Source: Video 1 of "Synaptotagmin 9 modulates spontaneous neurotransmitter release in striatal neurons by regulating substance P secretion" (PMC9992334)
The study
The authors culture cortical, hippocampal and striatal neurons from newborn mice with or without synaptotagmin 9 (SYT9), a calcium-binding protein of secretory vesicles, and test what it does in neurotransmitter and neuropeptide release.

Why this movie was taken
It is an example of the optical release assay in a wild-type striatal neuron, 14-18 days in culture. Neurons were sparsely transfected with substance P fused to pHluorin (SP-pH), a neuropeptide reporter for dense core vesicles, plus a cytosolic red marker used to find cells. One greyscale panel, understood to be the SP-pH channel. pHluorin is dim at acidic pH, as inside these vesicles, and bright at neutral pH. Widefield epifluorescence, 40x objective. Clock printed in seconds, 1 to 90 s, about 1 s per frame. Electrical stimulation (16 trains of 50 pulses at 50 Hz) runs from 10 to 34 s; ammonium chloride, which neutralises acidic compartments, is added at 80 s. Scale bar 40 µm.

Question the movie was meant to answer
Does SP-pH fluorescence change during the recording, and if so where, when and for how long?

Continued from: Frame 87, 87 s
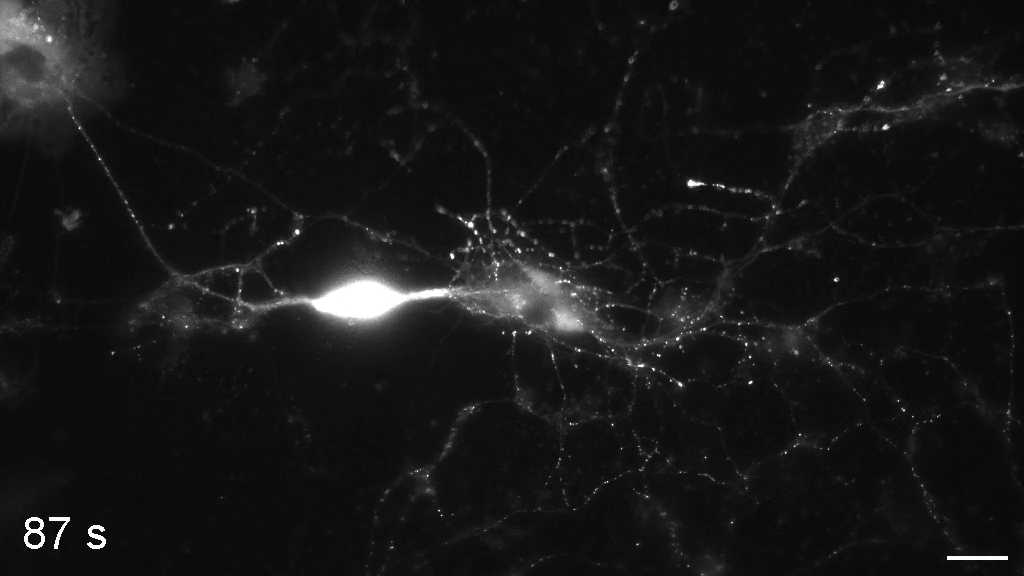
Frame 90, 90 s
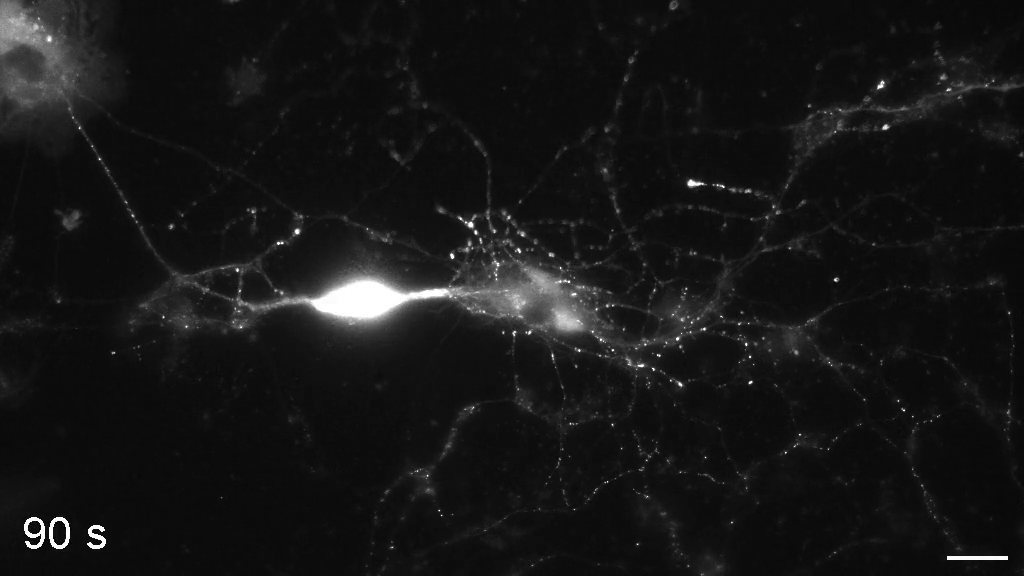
The neurons stay on the ammonium chloride plateau to the end of the recording. Between 87 and 90 s, SP-pH puncta around the broad cell, on the branches below it and along the short beaded neurite keep their places and nearly all their brightness. The remaining dimming is so small that bleaching could account for it. Vesicles unmasked about 9 s ago thus show no sign of reacidifying or losing cargo, and none clearly travels.

Over the whole movie, SP-pH rises twice. Scattered neurite sites light up from about 2-3 s into the bursts; many fade within seconds while others last tens of seconds, which is most likely calcium-triggered fusion. Ammonium then reveals a widespread acidic store within 1-2 s, with about three times the peak burst signal, so much of the cargo was never released or was recaptured. At the sites that had fused and faded, only about three in ten brighten strongly again, so most of those probably lost their peptide. This wild-type cell alone cannot show whether SYT9 drives that fusion; that needs neurons lacking it.

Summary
The neuron packs substance P-pHluorin into acidic dense core vesicles, where it stays quenched until a fusion pore opens or the lumen is neutralised. From 1 to 10 s the neurons rested without clear release. Bursts began at 10 s; the first few SP-pH puncta lit up along thin neurites at 12-13 s, and recruitment was fastest around 16-20 s. This gradual start fits known dense core vesicle behaviour, in which fusion peaks only after several bursts (PMC6187028), probably as calcium builds up. Many sites were brief: some faded from about 15 s while others were still opening, and a second wave of fading came at 32-36 s, around the end of stimulation at 34 s. About a quarter of the sites stayed lit to 80 s; no clear new release followed the bursts. At 81 s ammonium chloride reached the cells and within 1-2 s revealed an acidic store along the neurites with about three times the peak burst signal, which stayed bright to 90 s. Much cargo was therefore never released or was recaptured, but most sites that had fused and faded did not brighten strongly again, so they had probably lost their peptide. Calcium, spiking and peptide escape were not measured.

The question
Yes: SP-pH changes twice, and the movie shows where and when clearly. Scattered neurite puncta brighten from about 12-13 s, and the signal peaks at about 21-25 s. About half of the sites last 10 s or less, a quarter of them 3 s or less, and about a quarter last beyond 40 s; some other lasting puncta were already bright at 1 s. The second rise, at 81-82 s, is widespread along neurites, includes the saturated neuron's soma and nearby processes, and persists at 90 s. Durations are approximate, because overlapping puncta, roughly 1 s sampling and bleaching of about 40% in steady puncta by 80 s blur individual lifetimes. Fading alone cannot separate peptide loss from resealing, and one wild-type recording cannot test SYT9's role.

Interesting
1. Release sites differ in lifetime and in their answer to ammonium. About three in ten faded sites recover strongly, while seven in ten of the lasting sites brighten further. Brief sites may mostly empty, and lasting ones may sit in vesicle-rich varicosities. The difference is fairly certain, its cause is not, since neighbouring vesicles can share a spot. Briefly acidifying the medium before ammonium would quench exposed reporter but spare resealed vesicles.

2. New fusion slows while bursts continue, and many remaining sites switch off around the end of stimulation. Releasable vesicles may run out, or calcium entry may fall, and some pores may need continuing activity to stay open. I am confident in the timing to within about a second. Simultaneous calcium imaging and a second stimulation after rest would help separate these.

3. The broad cell's central clumps, bright at 1 s, dim by about 25-45% before ammonium, much like steady puncta, and then rise no more than the cytoplasm around them, while puncta on processes around the cell respond strongly. The cell may be largely untransfected, with autofluorescent clumps, and contacted by the saturated neuron's processes. This is speculative, since near-neutral reporter could look similar. The cytosolic red marker could trace ownership, and untransfected controls would measure autofluorescence.

